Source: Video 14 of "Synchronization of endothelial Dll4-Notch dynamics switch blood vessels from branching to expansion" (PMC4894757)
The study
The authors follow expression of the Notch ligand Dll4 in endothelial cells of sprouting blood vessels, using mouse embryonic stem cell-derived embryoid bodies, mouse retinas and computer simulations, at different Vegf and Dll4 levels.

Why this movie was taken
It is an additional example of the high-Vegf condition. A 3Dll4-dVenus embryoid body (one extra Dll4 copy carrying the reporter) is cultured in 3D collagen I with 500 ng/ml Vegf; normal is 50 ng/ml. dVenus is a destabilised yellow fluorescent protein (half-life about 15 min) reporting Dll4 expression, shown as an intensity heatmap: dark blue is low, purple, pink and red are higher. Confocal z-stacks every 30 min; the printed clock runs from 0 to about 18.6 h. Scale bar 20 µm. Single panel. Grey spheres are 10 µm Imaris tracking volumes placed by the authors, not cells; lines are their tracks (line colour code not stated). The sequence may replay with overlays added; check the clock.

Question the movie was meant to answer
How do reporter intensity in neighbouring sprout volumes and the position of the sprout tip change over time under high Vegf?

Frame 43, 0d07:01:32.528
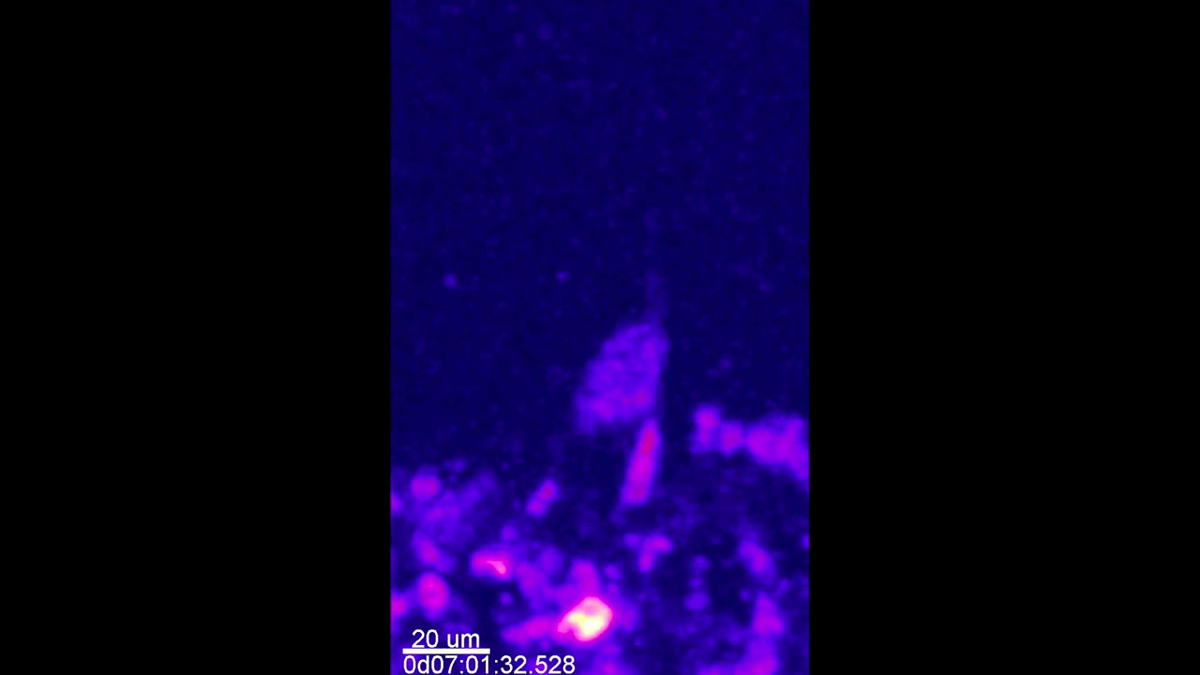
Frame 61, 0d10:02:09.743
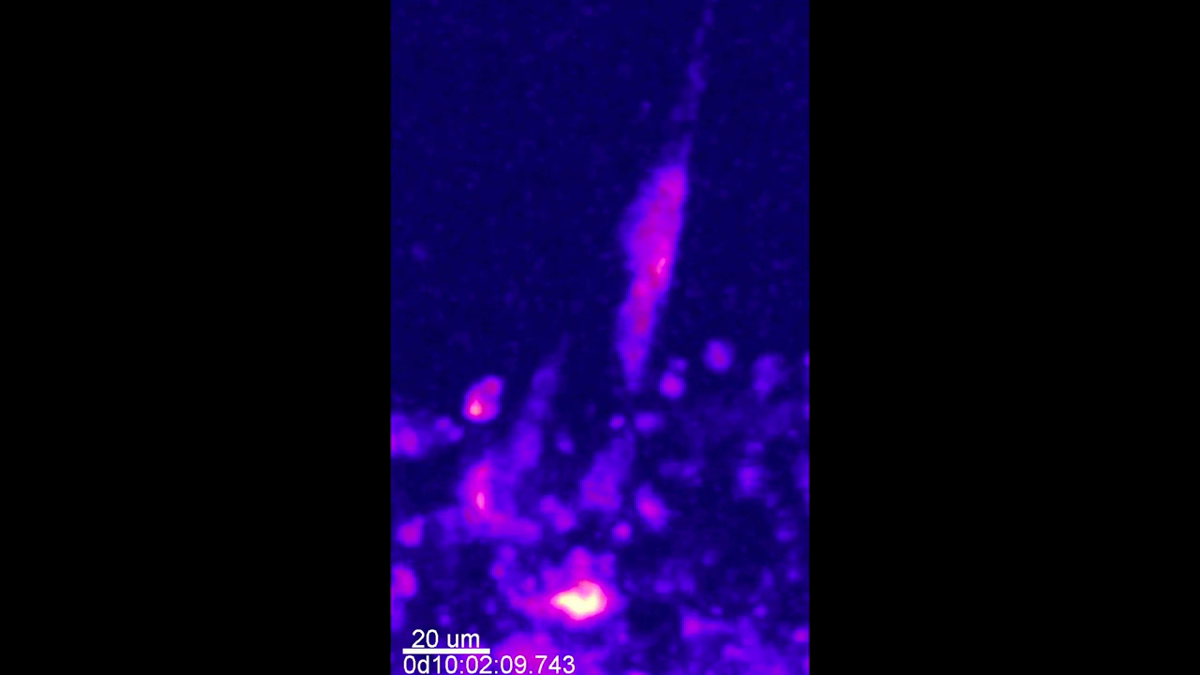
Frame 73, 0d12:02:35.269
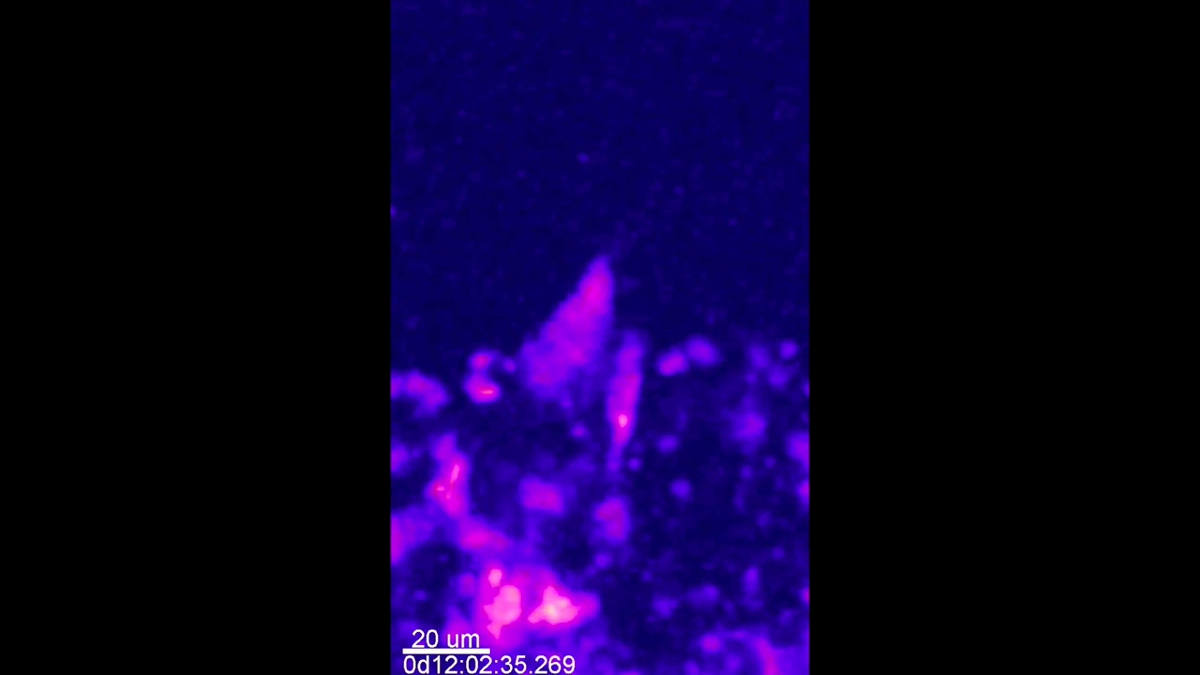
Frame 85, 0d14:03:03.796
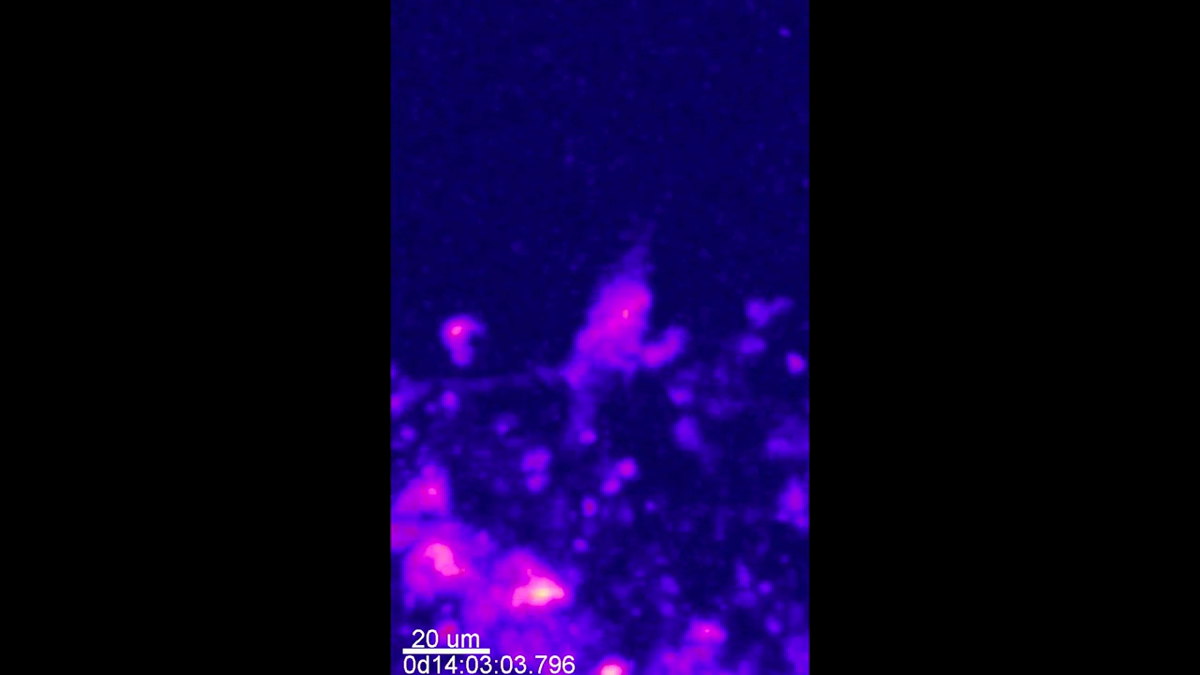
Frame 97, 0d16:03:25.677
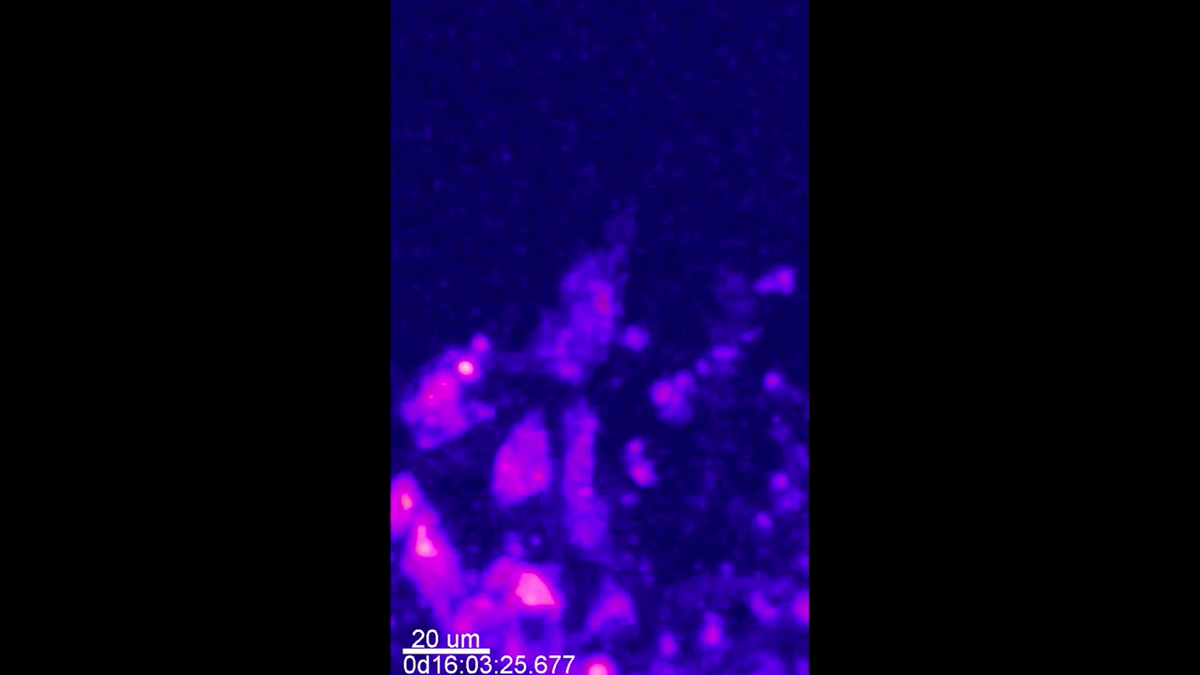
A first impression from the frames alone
The two longest advances each follow a dVenus-stronger follower closing up on a weak front. Seen: at 7 h a broad, weak front is trailed by a slim, stronger body. By 9.5 h they form one spindle, the front is brighter, and the longest reach follows at 10 h. At 16 h a weak front again sits ahead of stronger followers. They close in by 16.5-17 h, the front brightens, and it returns to its furthest reach by 18.5 h. When bodies are separate or splayed (inverted V at 11 h, two bodies at 12-12.5 h), the sprout loses ground. Known: Dll4 on one cell activates Notch in cells it touches, so a Dll4-high follower would be expected to restrain the front cell. Inference: follower contact may instead give push, anchorage or a shared rise in Dll4, so advance would depend on contact rather than on a single selected tip cell. The first surge (about 2.5-4 h) began before the column joined, and the 16-16.5 h step only overlaps likely first contact, so the link is not universal and its order is unresolved.

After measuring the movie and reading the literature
Followers join the front; cause not shown
In one vessel sprout a bright body behind a dim front joins it around both long advances, but in one of the two cases most of the front's advance came before they rejoined, so the movie does not show that the joining drives the advance.

What cannot be tested comes first. Cause needs labelled membranes, faster imaging, ablation and more sprouts. The movie gives one sprout, two joinings and a reporter that leaves Dll4-low cells dark.

The first reader's description is largely there. A dim front is trailed by a brighter body at 7-8.5 h and again at 16 h. The pairs join by 9.5 and about 16.6 h, and the front is brighter around each long advance.

The proposed cause is not supported: the order differs between the two events. In the first, about 35 of 47 um of body advance came before the bodies were seen to rejoin. This does not show that contact is irrelevant. The bodies were touching when the advance began, then parted. The clearest advance across an open gap is only 3-11 um, and the faster step to 9 h happened while the gap was closing. The mean brightness of the front rose before rejoining, but its summed signal hardly exceeded the 7 h value, so some of the change is compaction. After rejoining, the body gained little while the thin leading process gained about 40 um. In the second event the body surged after joining, though the thin process lengthened in the same 30-min step.

Retreat does not require separation: the tip lost nearly 30 um by 11 h with the bodies joined, and a merged mass later stood still. Pooled over scored steps, the contact effect changes sign with the cutoff. The strictest cutoff leans towards contact, but separated steps are too few.

None of five other movies repeats the full pattern. In Video 10 the front advanced about 59 um in 3 h behind a visible gap, then slowed as it closed; in Video 7 a separated front retracted. Video 6 shows, by eye, a weaker follower joining and slow advance afterwards. The other high-Vegf movies, 9 and 15, have no clean separations.

The source paper plots this sprout's advance and retreat, and Figure 4-figure supplement 1 already depicts a front cell and a trailing cell meeting as their reporter signal peaks. Aortic-sprout tracking has linked elongation to incoming cells, and a follower's approach to the old tip turning back.

Verdict: the joinings are seen; contact as driver is not supported and not excluded. The best reading, about 65%, is ordinary cell rearrangement in an extending and retracting sprout. What remains new is a co-occurrence in one sprout, in the supporting order for 1 of 2 joinings.

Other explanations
1. Follower contact or supply promotes or sustains advance: about 20%. For: event 2; process extension at joining in event 1; Video 7's separated front retracts about 24 um (frames 149-179); cell inflow accompanies elongation in aortic sprouts. Against: event 1 order; retreat in contact; Video 10.
2. Shared Dll4 rise drives advance (authors' view): about 15%. For: brightness and reach are both high at about 10 and 17-18.6 h; levels r=0.49. Against: change in brightness vs same-step advance r=0.14; brightness vs next step r=-0.08; change vs next step r=0.38, not significance-tested.
Measurement rivals, which may hold alongside any of these:
3. The gap is only a reporter gap bridged by a Dll4-low cell: about 40%. No membrane label, so it cannot be excluded, and it would undercut my order argument as well as the reader's contact claim.
4. Front brightening is a second cell overlapping in projection: about 40%. For: bright right and weak left parts of the front at 6-6.5 and 8.5 h, two limbs at 11 h.
5. Repeated frames, bleaching, background change: not the cause.

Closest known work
PMC6594931 (opened), nearest: nuclei tracked in mouse aortic sprouts. Elongation surges coincide with cell inflow and stagnate without it; attraction at 8-30 um 'may reflect contact-dependent acceleration'; a tip cell turns back right after a follower comes close and the follower takes over. Same: advance linked to followers, cells overtaking. Differs: no Dll4 reporter; high Vegf vs normal not compared in this way.
PMC4894757 (source, opened): advance/retreat plotted for this sprout; a front-follower joining shown for Video 6.
PMC4654812, PMC8110786 (abstract openings only): overtaking in models; force-bearing leader-follower junctions.
Left as new: only the co-occurrence, in one sprout, of Dll4-reporter-stronger followers with two advances; not established as a rule.

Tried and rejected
Not possible here and needed for any causal claim: membrane or nuclear label, time steps well under 30 min, follower ablation, more high-Vegf sprouts with separable bodies, Notch read-out. Came out unstable: contact vs next-step displacement, sign changes with cutoff. Corrected: first hand-seeded edges at 6-6.5 h were too low; seed-free edges replace them. Seed-free gaps pick up debris, so are minimum values; for event 2 the threshold changes which part counts as edge (92 or 114 um at 16.6 h). First automatic segmentation of Videos 10 and 7 was noisy and was replaced by projected runs. Thresholding Video 6 caught background noise and gave no usable track, so it is judged by eye. Videos 9 and 15 judged by eye only.

